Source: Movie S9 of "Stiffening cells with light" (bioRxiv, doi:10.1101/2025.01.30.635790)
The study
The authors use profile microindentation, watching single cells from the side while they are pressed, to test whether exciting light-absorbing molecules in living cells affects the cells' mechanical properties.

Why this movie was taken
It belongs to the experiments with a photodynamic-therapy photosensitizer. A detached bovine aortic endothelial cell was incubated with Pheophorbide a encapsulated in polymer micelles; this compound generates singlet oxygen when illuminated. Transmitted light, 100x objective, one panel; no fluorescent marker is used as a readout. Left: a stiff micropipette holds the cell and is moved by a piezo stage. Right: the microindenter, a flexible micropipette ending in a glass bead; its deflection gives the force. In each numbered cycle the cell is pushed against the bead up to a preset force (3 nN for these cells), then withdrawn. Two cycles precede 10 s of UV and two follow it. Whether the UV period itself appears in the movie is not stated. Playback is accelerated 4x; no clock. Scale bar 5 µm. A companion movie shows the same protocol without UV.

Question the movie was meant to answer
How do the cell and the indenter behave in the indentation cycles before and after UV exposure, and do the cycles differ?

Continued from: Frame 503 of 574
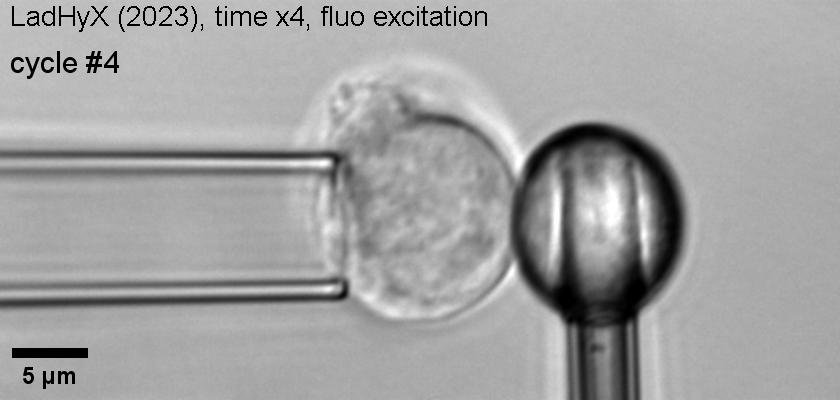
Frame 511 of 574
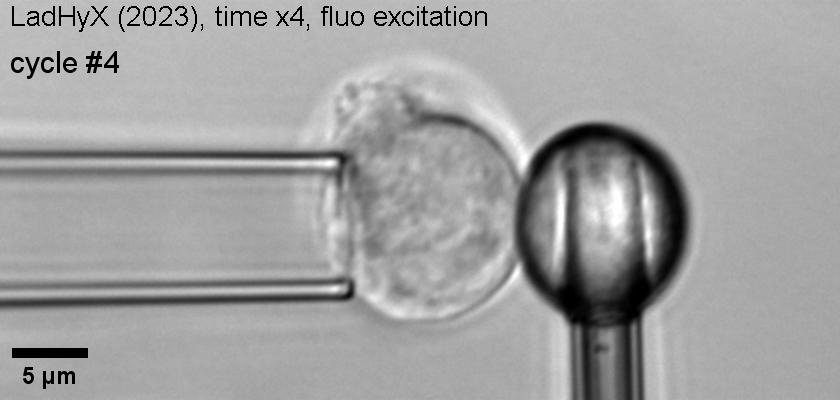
The cell is pressed to its cycle 4 peak and gives way less than in any earlier cycle. Between frames 503 and 511 the pipette advances steadily by about 0.4 µm. The bead is pushed back by almost 0.3 µm, while the cell shortens by only about 0.1 µm, so the bead takes nearly 70% of the motion.

Bead deflection totals about 1.25 µm, close to the earlier peaks because the force limit is preset, but the cell has shortened by only 0.8 µm, compared with about 0.9, 1.05 and 1.35 µm in cycles 3, 2 and 1. Contact lasts about 37 frames before the limit is met, against 50 in cycle 1. At similar load, granules in the cell interior shift about half as far as in cycle 1, and the bulge in the pipette hardly moves. The whole cell body has therefore become harder to compress, which a tenser cortex, a more crosslinked cytoskeleton or both could cause.

Deflection rises without a slip or drop, so the cortex gives no sign of sudden yielding. No new bleb forms and the lumpy patch persists. Withdrawal has not begun, so recovery in this last cycle is still untested.

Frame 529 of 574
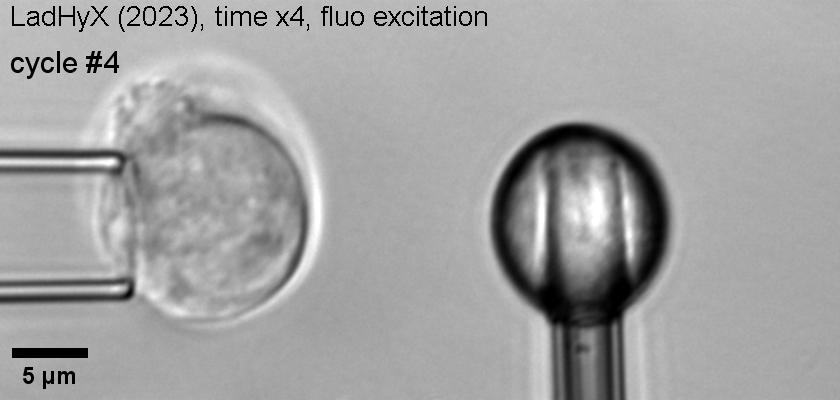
The cell springs back from its fourth load, so its deformation remains largely reversible even though it has become stiffer. By frame 514 the bead has given up its 1.25 µm deflection and the cell is just parting from it. The face is already round, and the cell regains about 0.8 µm, returning to its resting length with no visible dent. Its cortex and interior therefore still store and return energy, without new blebs.

The cell also pulls harder on the bead as it leaves. From frame 514 to frame 517 the bead is drawn steadily past rest, to about 0.6 µm, while the gap to the cell widens to nearly 2 µm; by frame 518 it is back at rest. A pull that builds with distance and ends within one frame suggests membrane tethers or adhesive strands, too thin to see, stretching and breaking. The 0.6 µm is about half the peak push, or more than a nanonewton. Single tethers from other cells carry only tens of piconewtons [PMC8230032], so many would have to act together.

The drag was about 0.4, 0.1-0.2 and 0.5 µm after cycles 1 to 3. Adhesion was thus present before UV, and four uneven values do not show that singlet oxygen raised it.

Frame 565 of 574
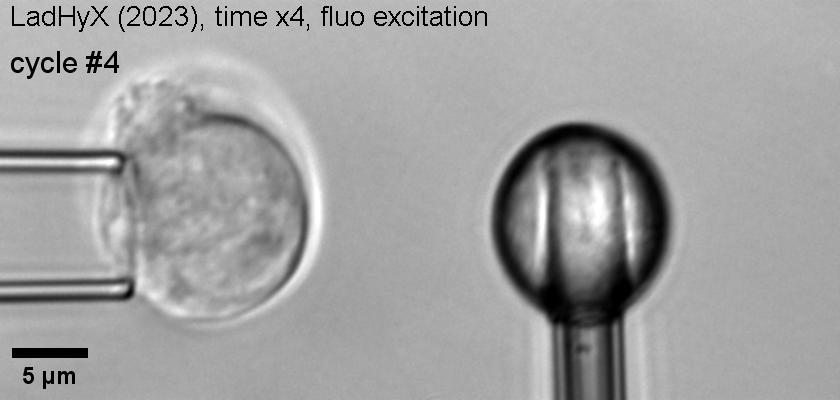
The cell rests unloaded after its last indentation, with no visible delayed reaction. Its length from pipette rim to free face stays constant, the granules keep nearly the same pattern, and the lumpy patch is stable without swelling or new blebs. The bead stays at rest, so the pull at separation left no lasting bond.

Across the four cycles the cell has stiffened step by step without changing shape. At equal bead deflection its indentation fell from about 1.1 to 0.9, 0.8 and 0.7 µm, which corresponds to an apparent stiffness roughly twice the starting value, if the contact is treated as a sphere pressed on an elastic body. Rebound stayed fast throughout, so the cell became harder to compress but no less elastic. In the companion cell without UV the same measurement stays nearly flat, so loading alone need not cause such a rise.

The rise nevertheless began between cycles 1 and 2, before the scheduled exposure, and continued at a similar pace. UV-driven singlet oxygen may have sustained it, by crosslinking proteins or activating contraction, but this one cell cannot separate that from a response already under way. Many cells compared with and without UV would be needed.

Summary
The detached endothelial cell behaves as a rounded, mainly elastic body that becomes stiffer from one indentation to the next. Its actomyosin cortex probably holds the membrane taut, while the cytoplasm and perhaps the nucleus add resistance as the bead sinks in. With no clock, times are frame numbers. In each cycle (starting at frames 1, 151, 292 and 431), the cell meets the bead about 43 frames in, near frames 44, 193, 334 and 474. Bead deflection peaks at about 1.25-1.4 µm at frames 94, 235, 373 and 511, as the preset force requires, but the cell's shortening at the peak falls from about 1.35 to 1.05, 0.9 and 0.8 µm. On withdrawal it rounds up within a few frames and lengthens no further at rest. By the protocol, UV fell between cycles 2 and 3, probably in the cut at 291-292. Afterwards the cell shows no swelling, new blebs or sudden yielding.

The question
The cycles differ. At equal bead deflection (1 µm) the cell is indented about 1.1, 0.9, 0.8 and 0.7 µm in cycles 1 to 4, and the bead's share of late loading rises from just under 60% to nearly 70%. Apparent stiffness roughly doubles, and the cell is stiffer in both cycles after UV than in both before. Loading speed, resting length and starting gap are nearly constant, and granules inside the cell also shift less, so the cell body itself resists more. The companion cell without UV shows no such rise, which fits an effect of excitation. However, the first step (about a third in apparent stiffness, cycle 1 to 2) precedes the scheduled UV, and the later steps (about a quarter each) only continue it. One cell therefore cannot show that UV caused the stiffening. Fast, nearly complete shape recovery does not change.

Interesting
1. Stiffening starts before UV. Repeated loading could trigger actomyosin tension, or transmitted light could already excite Pheophorbide a; the flat companion cell weakens both, but cells vary. In cancer cells, oxidative stress over hours stiffens the cortex through local F-actin [PMC12342840], far more slowly than here. The trend is clear, its cause uncertain; vary the number of pre-UV cycles, use red-free dim light, and block myosin or quench singlet oxygen.

2. The bead is dragged past rest toward the retreating cell by about 0.4, 0.1-0.2, 0.5 and 0.6 µm after cycles 1 to 4. After cycles 3 and 4 the pull grows across an open gap and ends within one frame (379-380, 517-518), as breaking membrane tethers or adhesive strands would. It also occurs before UV and in the no-UV companion (about 0.2 µm), so oxidation is not needed, though it might strengthen the bond. Tether reading moderate, UV link low; use membrane dye, passivated beads and faster imaging.

3. The lumpy patch near the pipette persists through all four loads, and the companion cell has a similar one. It could be a stable membrane reserve, or blebs with a rebuilt cortex. Its persistence is clear, its identity uncertain; image membrane and F-actin dyes, and challenge it with hypotonic swelling.

